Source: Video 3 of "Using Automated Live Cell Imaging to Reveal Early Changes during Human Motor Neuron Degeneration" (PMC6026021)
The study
The authors grow motor neurons from human embryonic stem cells (H9-Islet1::GFP reporter line) on mouse glia, withdraw trophic factors (TF: BDNF, GDNF, CNTF, with the N2 and B27 supplements) as a stress, and use automated imaging and software to follow individual neurons.

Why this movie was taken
It compares single-cell tracking in four conditions. Panels: a, TF kept throughout; b, TF withdrawn, then added back at day 6; c, TF withdrawn with 5 µm (micromolar) kenpaullone, a compound from an earlier motor neuron survival screen, present throughout withdrawal; d, TF withdrawn. Withdrawal was at day 1 of imaging. The caption once assigns the addback to panel C, apparently a slip for B. Colours are software overlays on the greyscale image: yellow, neurites; green, cell body; magenta, nodes (where neurites leave the cell body). 10× objective; images every 6 h for 14 days; no clock or scale bar in the frames shown.

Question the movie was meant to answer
How do neurites, nodes and cell bodies of individual motor neurons change over time in each condition, and do the conditions differ?

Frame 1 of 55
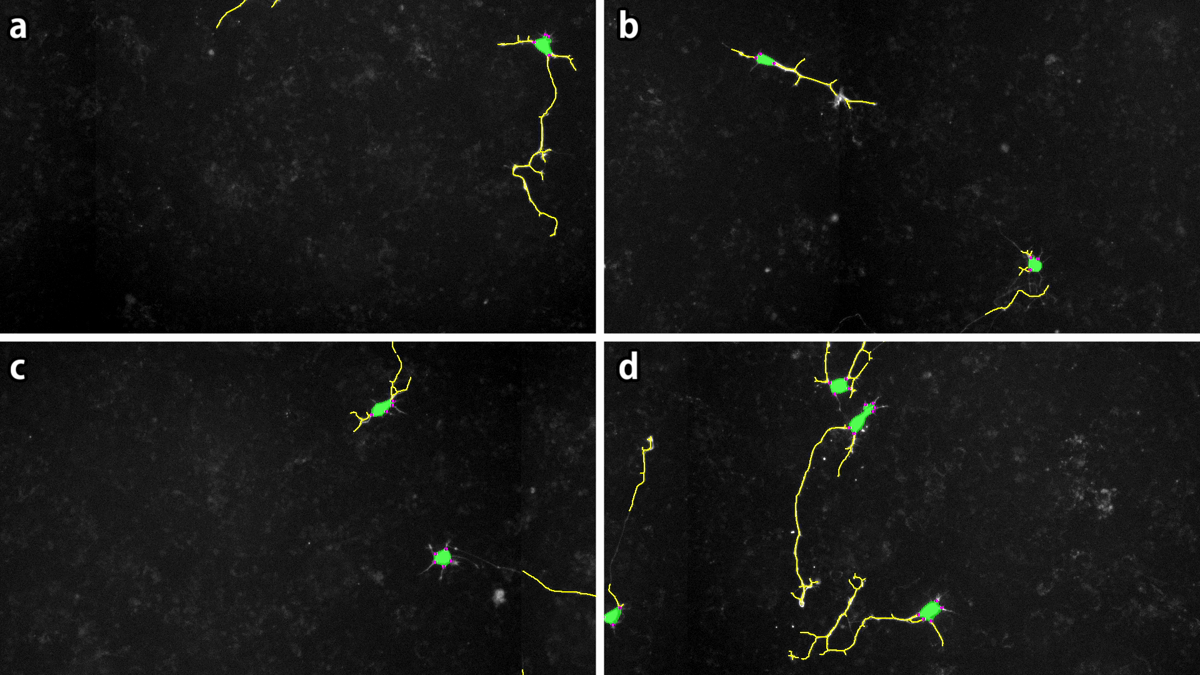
These human motor neurons depend on outside signals to stay alive and keep their neurites. In other work, BDNF acts through TrkB, GDNF through RET and CNTF through gp130-linked receptors, driving PI3K/Akt, ERK and JAK/STAT pathways that restrain cell death and support the cytoskeleton and axonal transport; purified human motor neurons grown without other cells need these factors to survive (PMC4206291). N2 and B27 add metabolic and antioxidant support, and the mouse glia beneath probably supply some more. Kenpaullone inhibits GSK3 and, in earlier work, the kinase HGK upstream of JNK, so it may block death signalling even without the factors. The experiment asks whether neurites, nodes or cell bodies fail first, and whether addback or kenpaullone changes that.

Withdrawal has not yet happened, so this is the baseline. The fields hold only one traced cell body in a, two each in b and c, and four in d, whose traced neurites total about four times those of c. The cells are already polarised: the neuron in a has one long, branching process, probably its axon, beside shorter ones, and two neurons in d also have long processes. Others are less elaborate, such as the round cell in c with short processes radiating from its body. Some thin neurites in b and c are visible but only partly traced, so traced length underestimates the arbor. Because the cells differ before any stress, each is best compared with its own start.

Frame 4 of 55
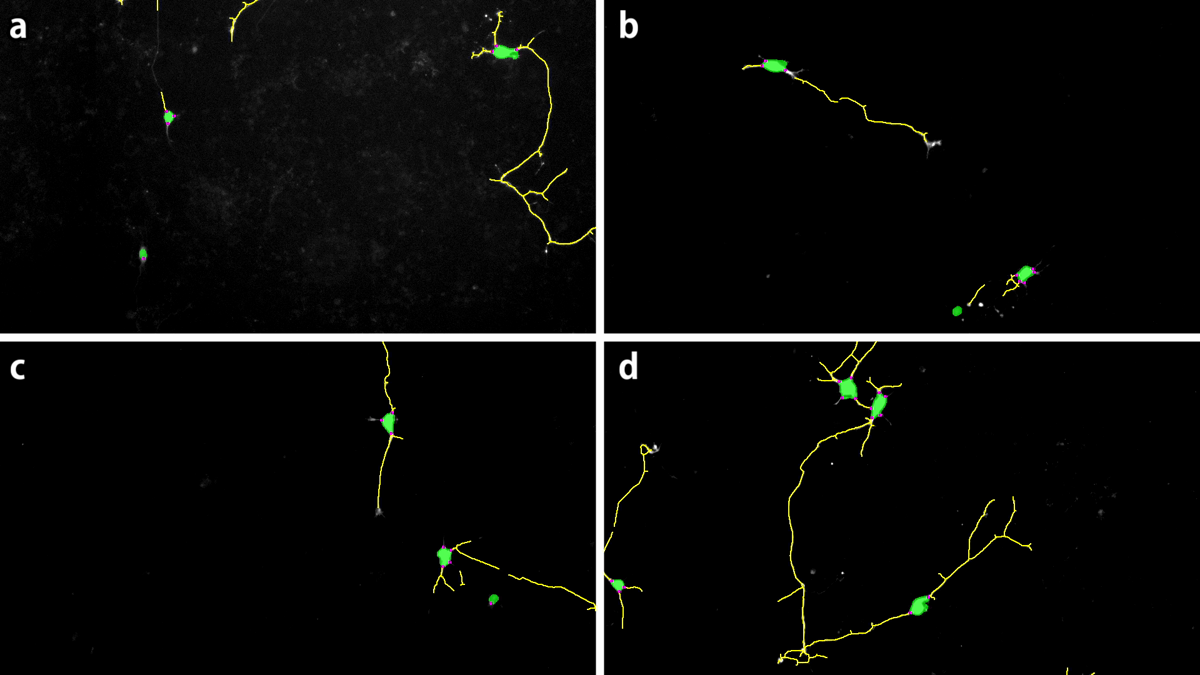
The neurons are still building arbors, mostly by lengthening one or two processes while small ones come and go, as growth cones add actin and microtubules. In d, the lower neuron replaces several short processes with a long branched one between the last two time points, making it bipolar. The upper neuron in c sends out a second neurite, mostly over the same 6 h. In a, the main axon grew early and now reaches the field edge. In b, the upper neuron's neurite lengthened and has since pulled back somewhat.

In the last 6 h the background haze vanishes from b, c and d and falls by almost half in a, so medium was probably exchanged in every well and only a received the factors again; this probably marks withdrawal. The lower neuron in b loses traced neurites, leaving scattered puncta: early fragmentation, or thin processes lost in darker images. Every main cell body persists, so no clear withdrawal effect yet. The small bodies newly detected in a, at least one bearing a process, may be migrating neurons or cells raising Islet1::GFP.

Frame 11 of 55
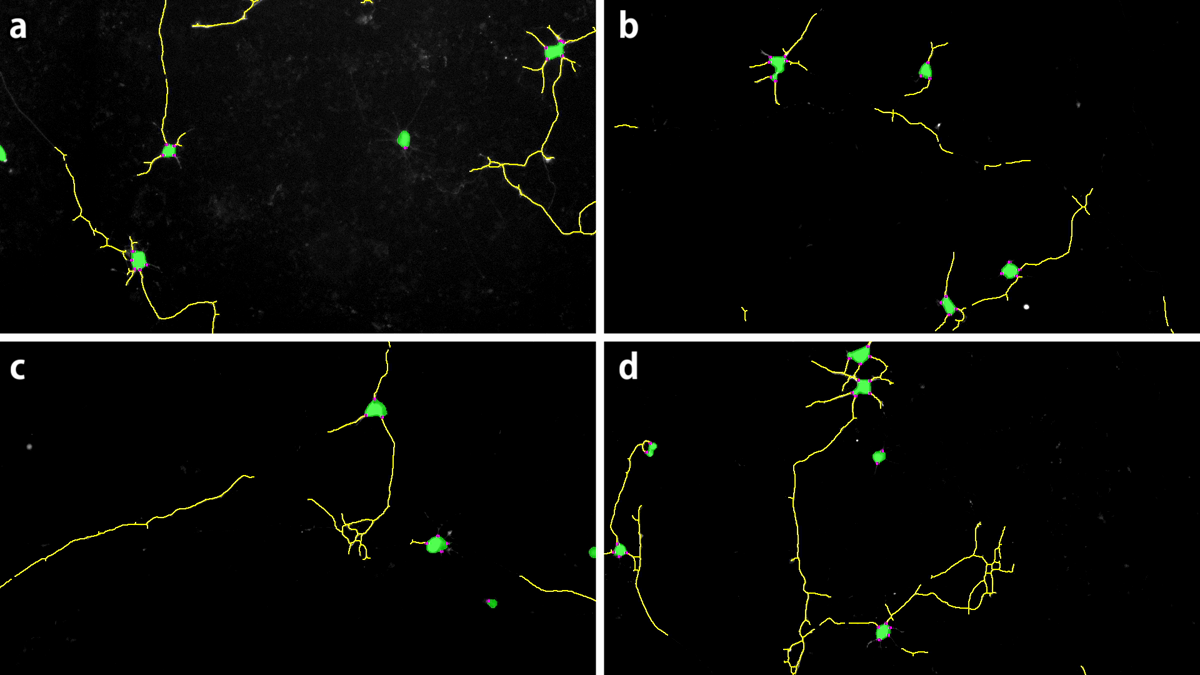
After roughly a day and a half without factors, the neurons in b, c and d still build and remodel arbors, probably on residual survival signalling and glial support. In d, the right-hand arbor of the lower neuron grows more branched, while the upper neuron's soma moves up beside its partner and keeps its long axon. In b, the lower neuron regrows neurites and its small neighbour sprouts some, so the earlier loss there was probably not degeneration.

Distal processes are less stable. In b, the upper neuron's long neurite extends until the last 6 h, then much of its trace vanishes, by breakage, retraction or dimming. In c, the upper neuron's leftward extension shrinks to a branched tuft, and the lower neuron loses most proximal traces. Both bodies persist.

In a, the small lower neuron has become bipolar, although its upper-left "neurite" entered from outside the field and is probably a neighbour's. Conditions do not yet separate clearly.

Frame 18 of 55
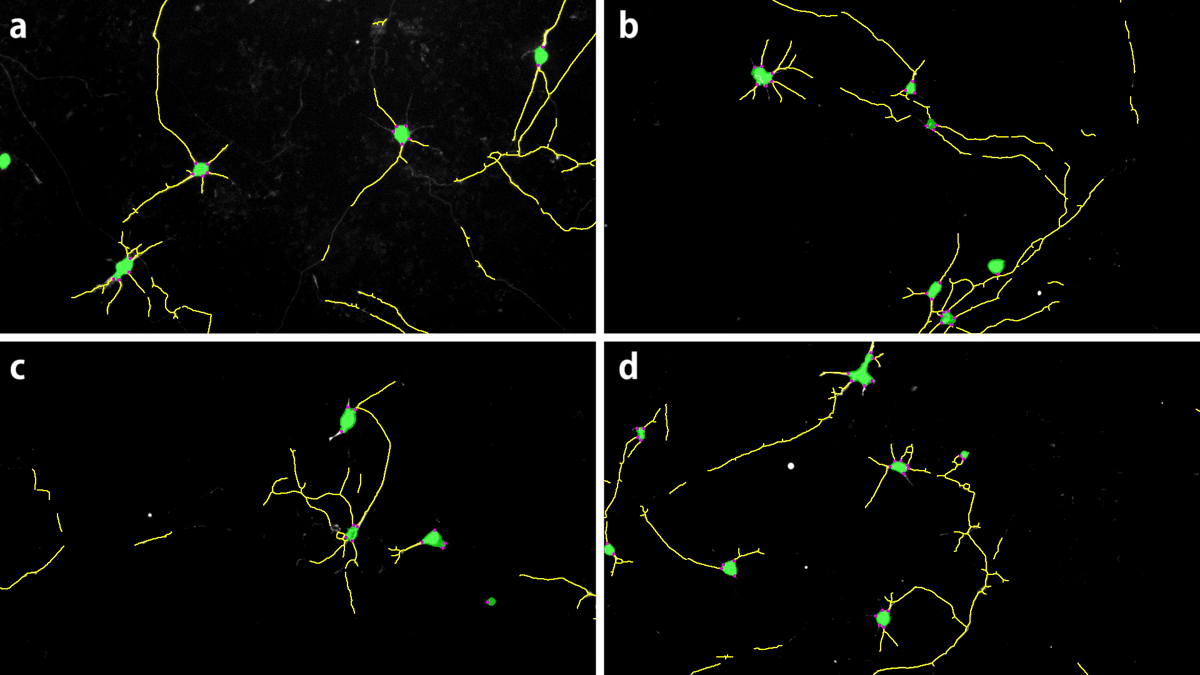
Three and a half days after withdrawal, the neurons in b and d still elaborate arbors as those in a do, so residual support, probably partly glial, still sustains growth. In a, the central neuron extends several processes, and the lower-left one adds short neurites, probably dendrites. The central body in d, nearly bare before, sprouts similarly, and a neuron newly detected at the lower left sends an axon toward the left-edge cells. Traces between b's upper and lower neurons quickly reconnect along the old route, so the earlier loss there was probably dimming.

Loss is axonal and local. The upper neuron's long axon in d separates from its soma as a new process extends beside it; the isolated segment stays whole for about 18 h, then disappears within the next 6 h, leaving a few bright puncta along its route. That sequence suggests Wallerian-like degeneration, which in other work involves SARM1 after NMNAT2 loss (PMC7611775), but one axon cannot implicate withdrawal. The long neurite in c also breaks up, despite kenpaullone.

Correction: c's tuft now contains a cell body, so it was probably partly a dim neuron's arbor.

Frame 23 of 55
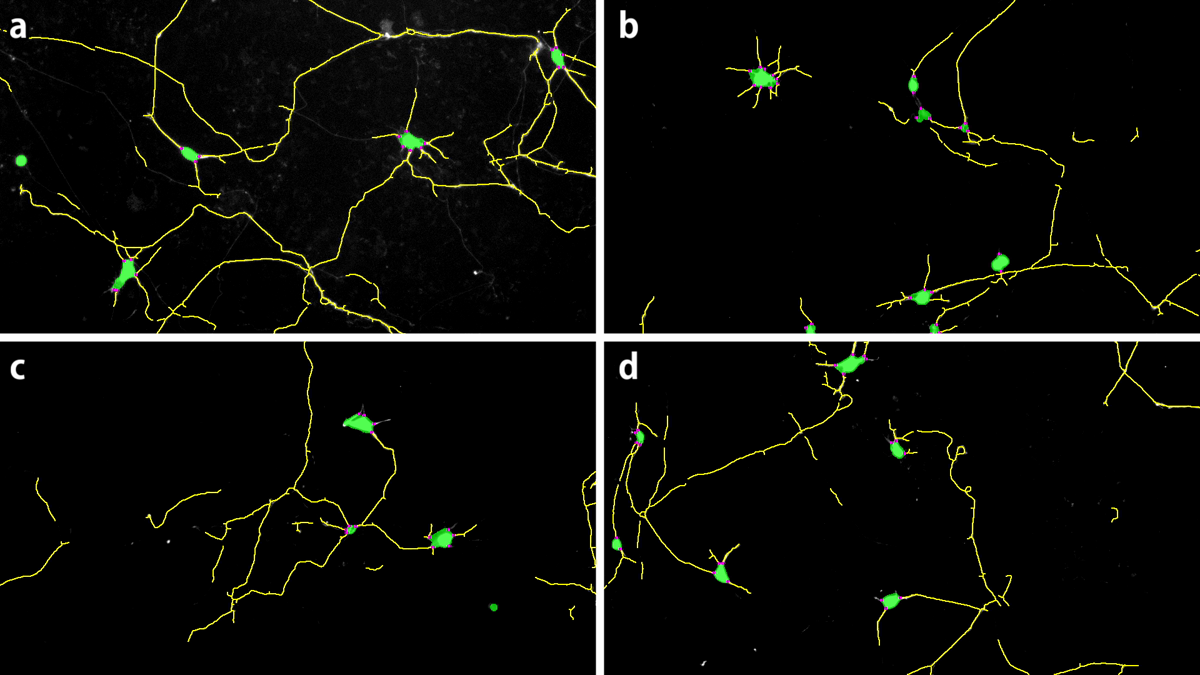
The arbor in a now outgrows the others, while somata persist almost everywhere. With factors, a's traced length doubles in 30 h, as axons build a network: a process from the lower field edge advances toward the left-hand neurons over successive time points, while the central-left soma becomes spindle-shaped. Some of a's gain is probably older, faint neurites becoming bright enough to trace.

The other fields do not yet rank by treatment: traced length rises by about half in c and a quarter in d, and is unchanged in b. In d, nearly five days after withdrawal, the central neuron loses most of its recent sprouts within about 12 h, while its long axon keeps fewer side branches. The lower neuron's curved axon straightens, probably under tension. Branch loss could reflect weak trophic drive or ordinary pruning.

In b, the route between upper and lower neurons goes untraced for two time points, then returns, so this is not degeneration. In c, the arbor around the small central soma expands, partly where a process from the upper edge joins it; kenpaullone may be sparing growth, perhaps by GSK3 inhibition altering microtubule dynamics. One small process-bearing body in d disappears and a small neurite loop lies in its place, so it may have been a looped process rather than a cell.

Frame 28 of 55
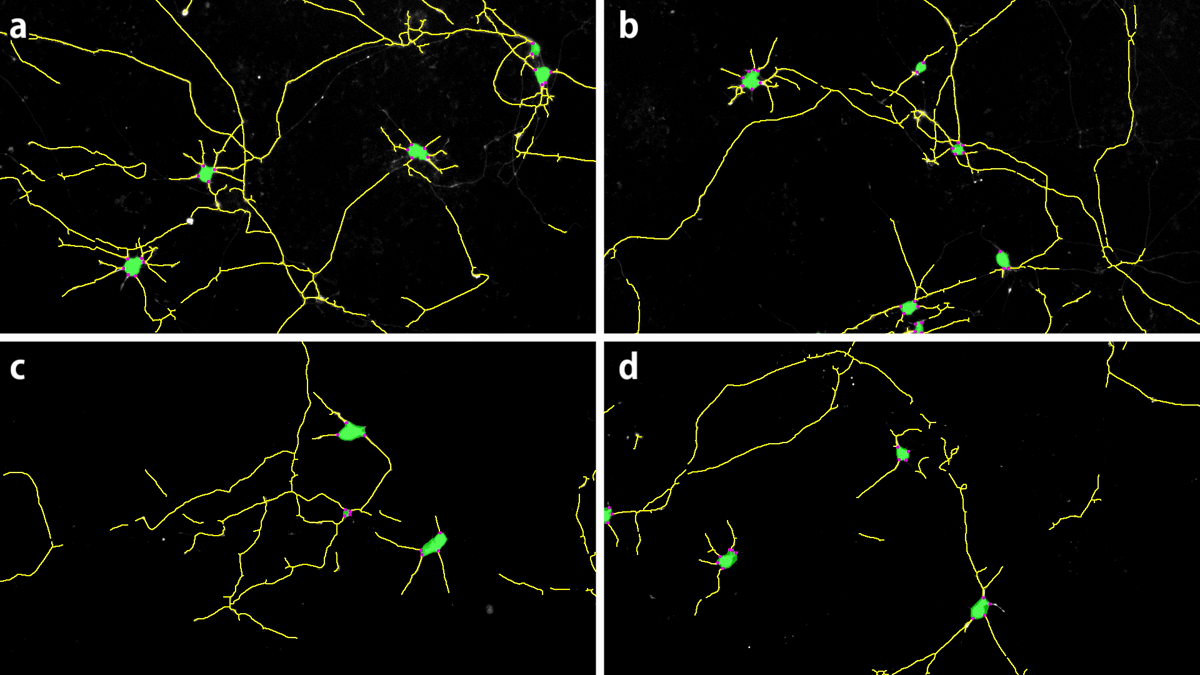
Without factors, the neurons in d now lose whole connections as well as fine branches. The lower-left neuron keeps its curved axon until the last 6 h, when it vanishes together with the small neuron near its far end, leaving only short processes. The top neuron rounds up and its soma is gone within about 12 h, leaving a few puncta, which suggests death; yet its long axon stays whole and now runs to the field edge, so the soma may instead have slipped out of view. Loss is not universal: the lower neuron's soma becomes spindle-shaped and glides to its axon's branch point, probably by motor-driven nucleokinesis, and an arching neurite grows.

In b, haze returns only in the last 6 h, as a's falls again by half, so medium was probably exchanged in both and this marks factor addback. By the time point before, b's traced length had already grown by about two-thirds, and a long neurite had reached the field edge, so this growth cannot be credited to rescue. Thin neurites become visible in b at the same moment, so fields with dark backgrounds probably hold more than is traced. One dim soma drops out as haze returns, so its fate is unclear.

The somata in a become more multipolar. In c, the arbor keeps branching despite withdrawal, while a process-free body fades.

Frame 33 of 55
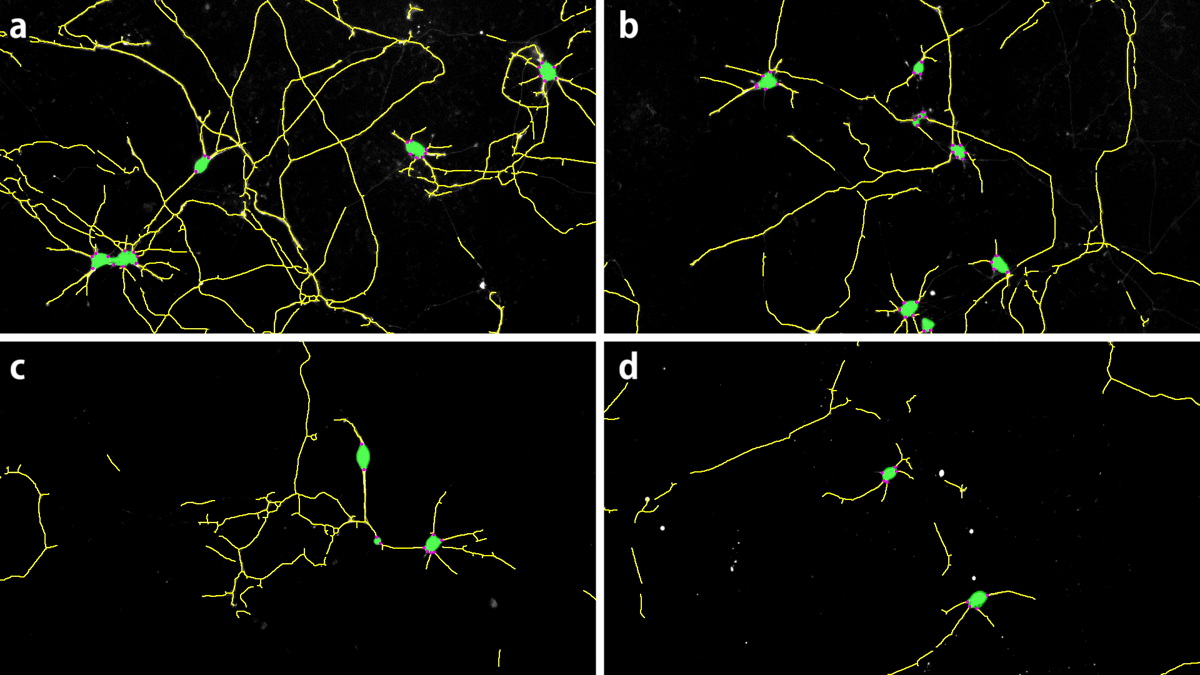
The conditions now separate most clearly in d, where prolonged factor loss takes neurites before somata. Over 30 h d's traced length falls by more than a third, while a's grows by almost half and b's barely changes. The lower-left neuron gives the clearest death: its last processes break into puncta, a smooth, bare soma persists for at least 6 h, and then only spots remain, perhaps through JNK and caspases. The left-edge neuron also rounds up and disappears, though there it may have left the field. The lower neuron's arching axon loses distal length first, then in the last 6 h breaks into puncta along its route, while its soma survives, resembling dying back.

In b, the upper neuron's longest neurite breaks into scattered spots just after the presumed addback, so rescue is not immediate. Over the next day its processes regrow and a neighbour extends a long branched neurite, consistent with restored trophic signalling. The dim soma that dropped out is detected again, so it had not died.

In c, the upper soma becomes spindle-shaped and glides along its straightening process, and all main somata persist. In a, the network densifies; a second soma emerges beside the lower-left neuron, probably migrating or previously overlapped, since motor neurons are postmitotic.

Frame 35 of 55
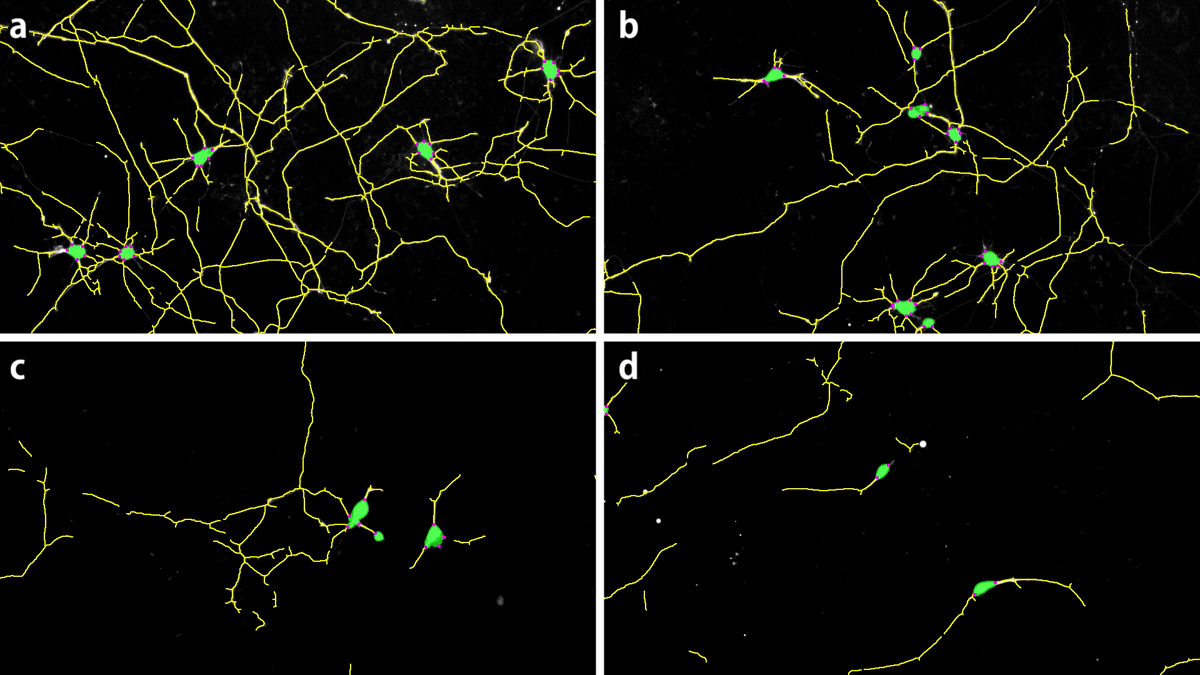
Loss of factors in d is now simplifying the surviving arbors without stopping growth. Both remaining central neurons lose short processes and become unipolar or bipolar, yet each lengthens one neurite, so they probably still have enough microtubule assembly and transport for selective extension. The puncta along the broken arching neurite largely disappear, probably cleared by glia or washed away. A small process-bearing body appears at the left edge, so the left-edge neuron may have moved along the border rather than died.

Neurite breakage is not confined to withdrawal: in a, several processes near the left-hand pair give way to puncta within 6 h, while their somata survive, pull apart and stay multipolar as the wider network persists.

In b, a long neurite reaches the left edge in the last 6 h and the lower neurons branch further, compatible with restored trophic drive.

In c, the upper soma glides to its branch point mostly within the first 6 h, shedding its trailing process. The left arbor extends, but the right neuron loses traced branches, so kenpaullone does not prevent local loss.

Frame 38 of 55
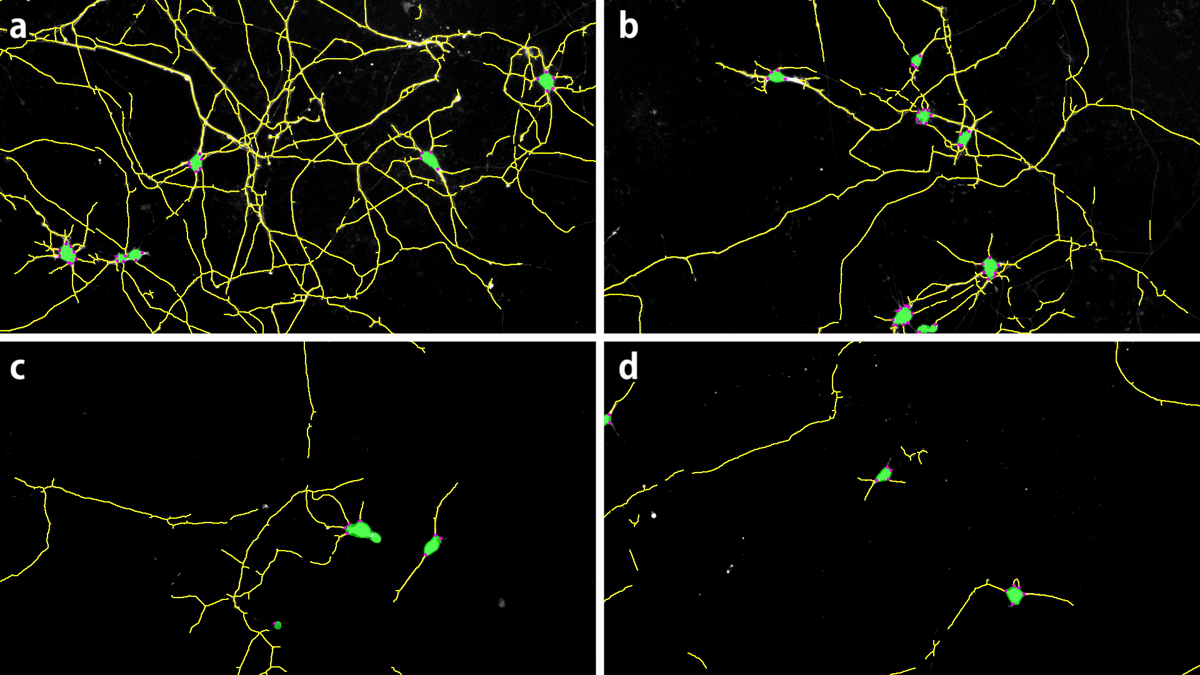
Without factors, the central neuron in d cannot keep the neurite it had just extended. Its long process breaks from its soma within the first 6 h, leaving a segment on the old route that then disappears, and only short processes remain. The lower neuron's soma rounds up and shifts, its right-hand neurite shortens, and its long arching axon turns patchy distally in the last 6 h while the proximal part stays attached. The gaps are short and a second fine neurite crosses there, so this could be early dying back, or only thin stretches too dim to show; one time point cannot tell. Selective extension in the central neuron was therefore brief. Both somata persist.

In c, the upper neuron sends out a long arching process, then loses most of it within 12 h, and its soma pulls against the small body. The left arbor still advances to the lower field edge, so growth continues under kenpaullone alongside turnover.

In b, the upper neurons become more interconnected and the lower pair gains parallel neurites, although right-hand traces become patchy. In a, the network persists, and one left-hand soma resolves into two touching lobes, from overlap or nuclear movement rather than division.

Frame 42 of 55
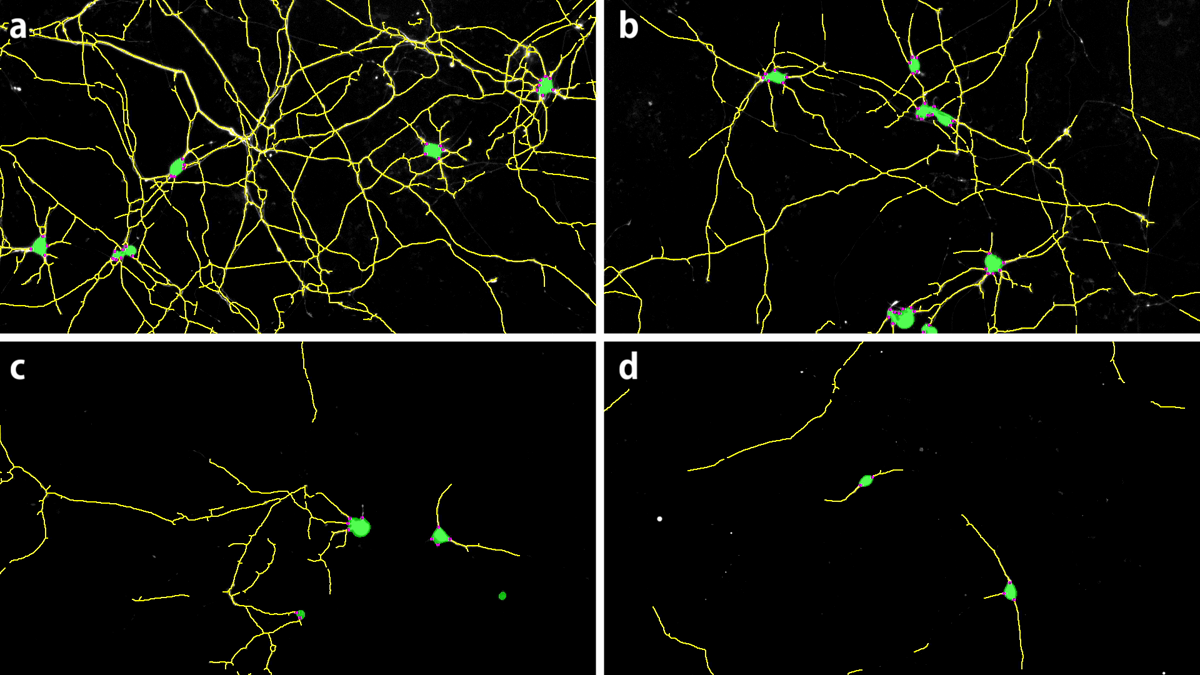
Without factors, the lower neuron in d rebuilds rather than adds. Its arching axon, patchy before, is continuous again along much the same route by 12 h, so those gaps were probably dim stretches; the real loss comes in the last 6 h, when the whole axon breaks up, leaving a stub at the soma and a few fragments along its path. Meanwhile a new upward process and a longer downward one give the cell a new axis, so it still has growth machinery but probably cannot support both. The central soma looks smaller, by about a sixth in outline, and stays sparsely bipolar. The left-edge neuron drops out, by death or by leaving the field.

In b, the upper-left neuron drives two long neurites toward the lower edge within about 18 h, and two central somata draw together, consistent with restored trophic drive. One long curved neurite dims to a faint thread on its old route, so it has thinned or lost GFP rather than vanished.

In c, the right neuron swaps its lower process for a sideways one. The body beside the upper soma disappears, by death or overlap. In a, the right-hand neuron turns from spindle-shaped to multipolar, and the left somata shift within a lasting network.

